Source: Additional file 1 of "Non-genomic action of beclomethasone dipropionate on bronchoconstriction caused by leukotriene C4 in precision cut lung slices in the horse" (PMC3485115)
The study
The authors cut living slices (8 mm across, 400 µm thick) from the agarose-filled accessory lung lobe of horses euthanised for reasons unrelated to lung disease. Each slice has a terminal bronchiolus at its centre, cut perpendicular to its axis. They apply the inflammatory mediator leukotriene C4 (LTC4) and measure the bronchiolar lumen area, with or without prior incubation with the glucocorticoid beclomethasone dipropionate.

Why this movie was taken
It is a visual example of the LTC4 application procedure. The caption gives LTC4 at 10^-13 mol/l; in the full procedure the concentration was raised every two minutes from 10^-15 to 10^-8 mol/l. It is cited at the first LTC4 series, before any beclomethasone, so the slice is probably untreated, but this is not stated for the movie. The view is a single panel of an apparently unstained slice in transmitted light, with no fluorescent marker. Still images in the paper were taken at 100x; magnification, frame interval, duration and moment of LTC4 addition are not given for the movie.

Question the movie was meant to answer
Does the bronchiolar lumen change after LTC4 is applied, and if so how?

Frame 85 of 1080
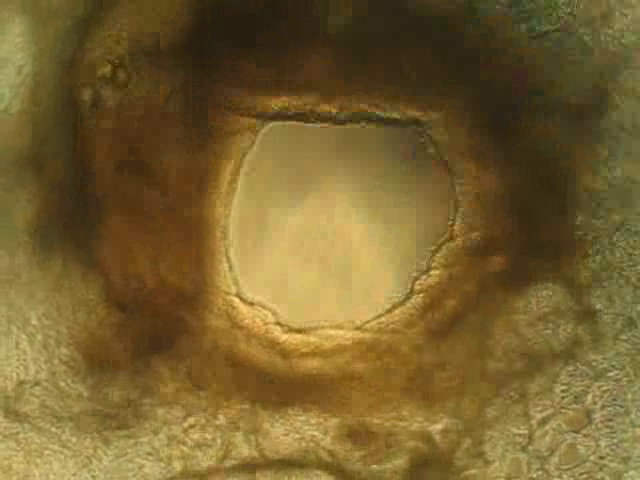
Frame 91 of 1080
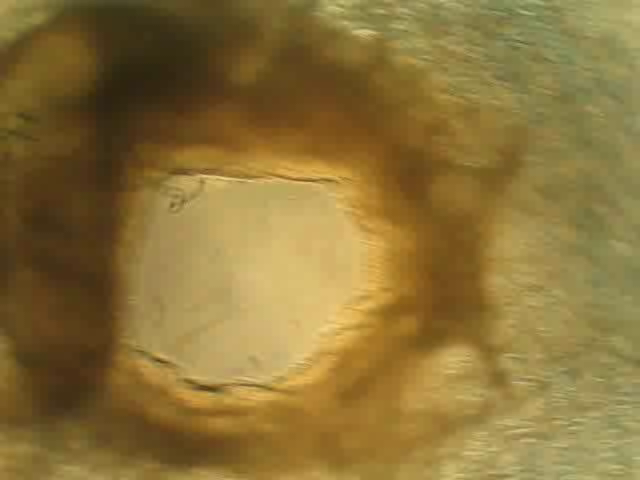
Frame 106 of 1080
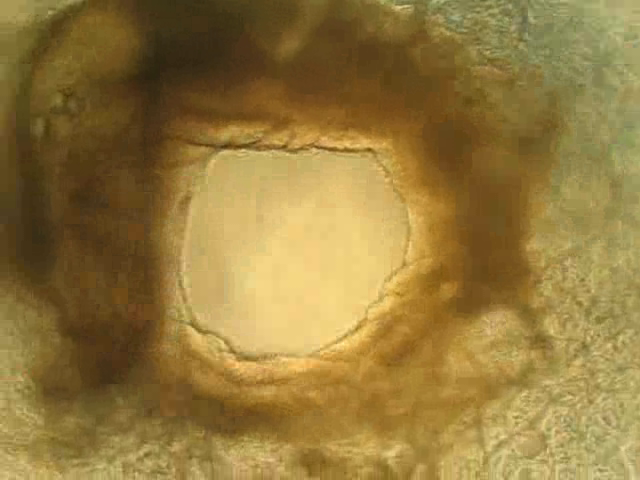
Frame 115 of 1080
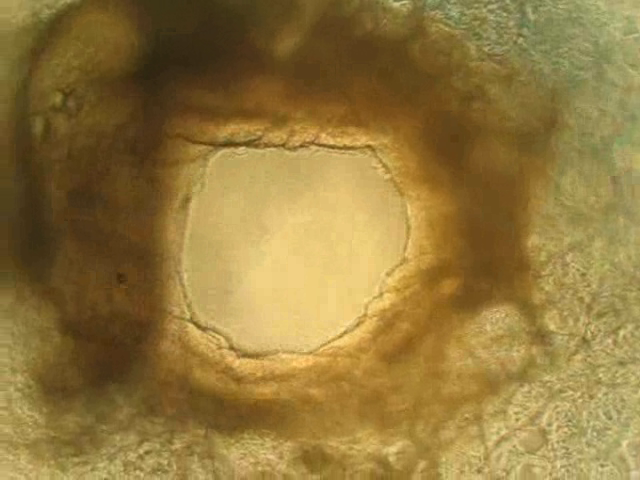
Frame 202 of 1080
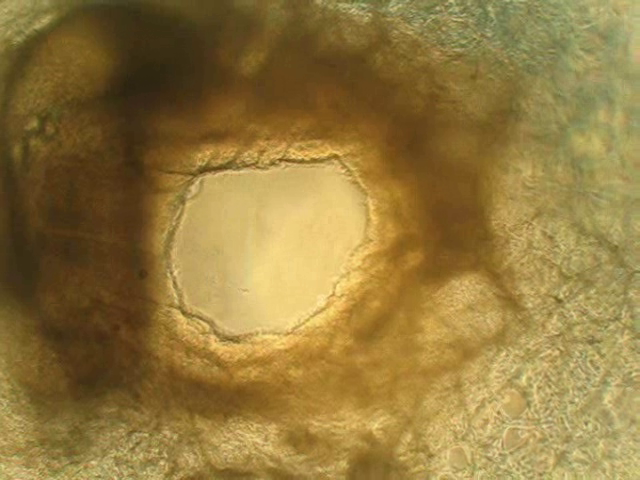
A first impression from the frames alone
Near-maximal constriction at a nominal 10^-13 mol/l, where ligand molecules should be scarce. Seen: the lumen falls to under a fifth of its resting area after one inferred addition. From the stated geometry (8 mm by 400 µm), the slice occupies about 20 µl. At 10^-13 mol/l that volume holds only about a million LTC4 molecules at equilibrium, shared by the whole slice and not just the muscle. In a cumulative series starting at 10^-15, this slice should already have met two lower doses, yet it starts wide and still. Inference: either the response is unusually steep and amplified (local conversion to LTD4, receptor reserve, secondary mediator release from resident mast cells), or the effective concentration or the trigger differs from the caption.

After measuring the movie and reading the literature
Airway's strong closure does not fit its label
In the one slice filmed, a horse airway narrows to about one sixth of its open area after what the caption calls a vanishingly small dose of leukotriene, yet the same paper's graph shows only about 7% average narrowing at that dose, so the stated dose or trigger may be wrong for this clip, or the slice was a rare outlier; no control was filmed to tell which.

First, what cannot be tested: this is one slice in one movie, with no vehicle addition, repeat or measured dose, so the cause of the contraction stays open.

The airway really does close. With the lumen outlined in every decoded frame, resting area is steady at 35,433 pixels (SD 183) and ends at 16.5% of that, or 15-19% with other outlines. The picture is jolted at frames 89-91, yet scale and lumen area are unchanged across it. Closure begins near frame 116, passes half at frame 289 and slows without a second step; it has not fully levelled off. The slice was not still beforehand: it was already turning about 2 degrees, and turns about 20 more later. With turning removed, all seven landmarks still move nearer the lumen centre, by 11-52 pixels, which fits muscle contraction, although the muscle cannot be seen.

What is doubtful is the dose. The caption says 10^-13 mol/l. The paper's own Figure 3 shows untreated airways at about 93% of resting area at that dose, SD about 9, and at about 21% only at 10^-8. In Figure 2, none of 13 horses has a half-maximal dose as low as 10^-13; the mean is 2 x 10^-10. The text says only that narrowing starts at 10^-13. The movie looks like the far end of the dose curve while labelled as its foot, and the paper does not remark on it.

My preferred reading, at about 65%, is that caption and stimulus do not match: a higher leukotriene step, the methacholine viability test, or a delivery error. This is inference; nothing in the file identifies any of these. Against it, a single very sensitive slice fits the averages: it would need an SD of only 4-8 among horses, within the plotted 9, whereas a whole horse behaving so would need at least 23. The jolt itself is a third possibility: human bronchi contract through leukotriene release after stretch, but after five minutes of it and over about eleven.

The first reader's molecule count is correct for the slice volume (1.2 million) but is not a real limit, because the bath also supplies ligand. Potency is the stronger objection: LTC4 acts at 3.9 nM on CysLT2, and sheep slices respond half-maximally to about 0.2-10 nM LTD4.

So the observation stands, the 'dose or trigger differs' half of the interpretation is favoured, and the 'amplified response' half has no direct support. What remains is a caution about this clip, not new airway biology.

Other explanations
1) Genuine outlier slice, highly sensitive to LTC4 (about 0.17). For: caption; 78 first-series slices are planned in the text (6 from each of 13 horses). One slice at 16.5% among 3 (or 6) slices otherwise at 93% gives a horse mean of 67% (or 80%) and needs SD across horses of only 7.7 (or 3.8), within the plotted 9. Against: a whole horse at 16.5% would need SD of at least 23; 1 to 3 orders of magnitude below reported EC50s. LTD4 conversion, receptor reserve and mast cells: 0 tests possible.
2) Contraction set off by the jolt or handling, not by drug (about 0.13). For: follows frames 89-91; no vehicle; in human bronchi a 5-minute stretch releases leukotriene and raises tone. Against: that needed sustained stretch and took about 11 minutes to plateau; here the tissue moves without change of scale or lumen area. A shadow returns around frames 960-1060 without jolt or faster narrowing, a weak control as the airway is already narrow.
3) Optical or tissue-movement artefact (under 0.03). Against: scale 0.999 across the jolt, 7 of 7 landmarks nearer the lumen centre afterwards, visible wall folding. Rotation by about 20 degrees is real but does not change area.
4) Too few molecules for any response (about 0.02). Arithmetic right: 20.1 µl, 1.2 million molecules, but the bath volume is unstated and larger (1 ml would hold 60 million), so this is not a limit; receptor occupancy is the better objection.

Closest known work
Nearest, opened: PMC3485115 (source). Same tissue and drug; mean lumen about 93% at 10^-13, movie 16.5%. What is left as new is only the unremarked mismatch between this clip and that curve. PMC4167544 (opened; sheep slices, LTD4): same kind of assay, log EC50 -9.7 and -8.0; other species and ligand. PMC3334752 (opened, passages; human bronchi): stretch causes leukotriene-dependent tone; sustained stretch, slower, not slices. PMC12830604 (opened, passages): LTC4 EC50 3.9 nM at CysLT2 in cells, not airway muscle. PMC4989902 (opened, passages): mouse slice, methacholine, airway closure deforms nearby lung, maximal at about 1 minute; other agonist. PMC7330131 (opened, passages): mast-cell route to leukotriene-mediated contraction, human and guinea pig; no LTC4 dose comparison. The equine LTC4/MK-571 slice study (source ref. 17) did not appear in searches and was not read. PMC5901261: opened, no relevant text.

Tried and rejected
Zoom, refocus or framing as cause: rejected, scale 0.999 across the jolt. Segmentation bias: end value stays 15-19%. Watershed outline: leaks, not relied on. Raw landmark displacement as proof of inward pull: withdrawn, mostly rotation; replaced by distance to lumen centre. Second hidden addition: no second onset. Molecule scarcity as a limit: bath volume unknown. Absolute timing: if the returning shadow near frame 1030 marks the next two-minute dose, half closure comes about 26 s after the jolt; a guess, nothing rests on it. Searches for femtomolar leukotriene contraction found no match in the results returned.

